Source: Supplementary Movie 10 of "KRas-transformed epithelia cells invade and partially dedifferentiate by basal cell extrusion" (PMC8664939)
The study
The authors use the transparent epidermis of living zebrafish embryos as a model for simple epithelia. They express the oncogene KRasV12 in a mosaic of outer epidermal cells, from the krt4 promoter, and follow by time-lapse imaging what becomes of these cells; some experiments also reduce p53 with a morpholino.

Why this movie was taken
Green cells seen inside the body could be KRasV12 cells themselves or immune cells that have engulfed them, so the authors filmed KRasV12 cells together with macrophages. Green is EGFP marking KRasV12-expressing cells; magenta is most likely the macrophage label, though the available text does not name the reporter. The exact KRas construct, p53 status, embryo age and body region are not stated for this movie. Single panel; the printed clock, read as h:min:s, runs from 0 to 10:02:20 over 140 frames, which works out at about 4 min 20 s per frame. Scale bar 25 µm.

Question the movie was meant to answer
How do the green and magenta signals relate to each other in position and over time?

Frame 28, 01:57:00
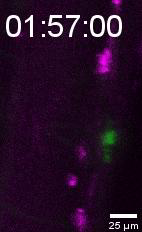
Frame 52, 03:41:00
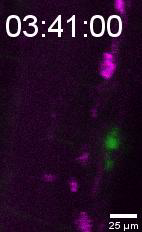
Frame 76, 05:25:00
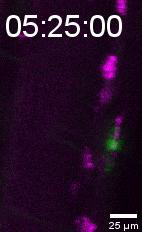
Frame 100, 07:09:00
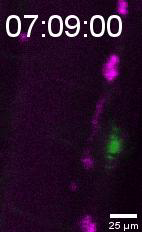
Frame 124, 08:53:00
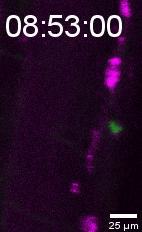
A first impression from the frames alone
Thin macrophage-labelled strands pass over the EGFP-positive cell for about two hours without consuming it. Seen: macrophage label overlaps the upper side at about 4:28, forms a strand along the upper lobe (4:50-5:25), becomes a spot on the body (5:42-6:00), then lies at the lower edge and beside the lower extension (6:17-6:34). The body stays in place with nearly constant EGFP. Established: leukocytes can probe Ras-transformed cells in zebrafish skin for long periods. Inference: inspection or partial sampling without whole-cell engulfment, or passage at another depth. The ordered top-to-bottom progression suggests one or a few cells gliding along the target.

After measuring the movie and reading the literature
Macrophage label passes over a Ras-expressing cell
In a movie captioned as showing no interaction, fluorescence from macrophages slides down over the single Ras-expressing zebrafish cell in view for about two hours and leaves its green signal unchanged during the pass, although a flat image cannot show whether the cells touched.

Two tests needed to claim contact, depth separation and passage over EGFP-only cells, cannot be run on this movie. What follows concerns one green cell in one movie.

The movie follows an EGFP-T2A-KRasV12 cell among macrophages labelled with mpeg:mCherry. The first reader reported thin macrophage strands passing over it for about two hours without consuming it. That is in the pixels. The green body shows no magenta when no macrophage is near, so this is not bleed-through. Magenta lies over the body in 22 frames, about 95 minutes, 75 of them unbroken, within a visit of about 2.4 hours. A bright strand descends about 48 µm at 0.4 µm/min and leaves below. Green stays level overall and beneath the magenta.

Several findings narrow the claim. The pass is not one glide: a small separate spot crosses first, and a fainter strand climbs the left side beforehand. An earlier overlap in frames 12-19 was missed. The green cell does not stay intact: from about frame 102, 25-30 minutes after the strand leaves, it loses its extension and most of its EGFP, jumps about 35 µm and ends as two fading dots. Death, division with movement, or defocus cannot be told apart; the grey tint of the remnant is matched by other small green fragments.

Contact is about even odds. In an off-cell control, the median position was occupied 3.75% of the time against 27.5% for the cell, but 5 of 60 positions equalled it, and this is one event. The strand also paused above the body, and another strand that never touched green moved as slowly.

The paper uses this movie to argue that invading cells are not macrophages full of debris. 'Not engulfed' holds through the pass; the caption's 'no interaction' is stronger than the pixels allow. A referee noticed fainter purple overlap in what I infer is this movie, and the authors disputed it. Fig. 3, Supplementary Figs 1-2 and the remaining supplementary text show no still or measurement of this pass.

The behaviour is known: leukocytes probe HRAS-transformed skin cells for more than two hours, and microglia spread over AKT1 cells for hours without phagocytosis. What is left is one unreplicated example with a krt4-driven KRasV12 cell. Z-stacks with EGFP-only controls would settle it.

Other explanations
1. Passage at another depth along a shared track, no contact: about 45-50%. For: flat view; another strand runs parallel without touching and is as slow; 5 of 60 off-cell positions are as occupied. Against: both bouts lie along the long axis of the green cell. Not excluded.

2. Partial sampling (trogocytosis), a subset of contact: about 8%. For: the lower extension looks whitish in frames 84-92 and EGFP falls from about frame 102. Against: no EGFP loss under the magenta, and no green-carrying magenta cell is seen leaving. The later loss begins about 25-30 min after the strand has gone.

3. The green object dies, or is cleared as debris, after frame 102: about 25%, as a later fate and not as an account of the pass. For: shrinkage, detached fragments, jump, fading dots, and magenta in the remnant up to 18.5 against a ring of -5, with overlap again in frames 123-125, 127 and 134-140. Against: small faint green fragments look just as grey elsewhere (frames 105-111), so compression can explain the grey; in rebuttal the authors describe migration then division. Defocus is also possible.

4. Bleed-through or compression artefact for frames 62-95: below 3%; the bright body gives no magenta when no macrophage is near.

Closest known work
Nearest, opened: PMC3001901 (passages). Zebrafish skin HRASG12V cells; leukocytes make extensive contact, 'often more than 2 h, seemingly probing'; a neutrophil glides over a Ras cell and engulfs pieces; macrophages engulf whole cells; early contacts average 4.2 min. Same: duration and gliding. Differs: HRAS in melanoblasts and goblet cells, with 3-D data.

PMC5821457 (passages): microglia/macrophages flatten on AKT1+ brain cells and move around them for hours without phagocytosis; control contacts are brief. Differs: oncogene and tissue.

PMC8120001 (passages): counts and durations of macrophage contacts with HRASG12V goblet-cell clones.

PMC9618776 (word search only): KRasV12 invasion follow-up, no match for 'macrophage' or 'immune'.

PMC4221567, PMC4585460, PMC6581915 (abstracts only): leukocyte infiltration of, or interaction with, pre-neoplastic skin cells.

Left as new: only the setting, one krt4-driven KRasV12 cell, and that a movie captioned 'no interaction' contains a long overlap in projection.

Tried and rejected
Bleed-through of EGFP: rejected.

EGFP loss under magenta: not found. The first version was invalid because its mask included the clock text.

A single top-to-bottom glide: too simple; separate earlier spot and ascending strand.

Slowing at the cell as proof of contact: withdrawn; the strand also pauses above the body and a non-touching strand is as slow.

Attraction to the cell: the off-cell control puts the cell in the upper tail (5 of 60 positions as occupied), but n = 1 event.

Grey late remnant as proof of engulfment: rejected; other small green fragments are as grey.

Constant EGFP peak as a measure: not used, the displayed peak may be capped at about 130-140; summed signal used.

Movies 7 and 9 as controls: no macrophage marker.

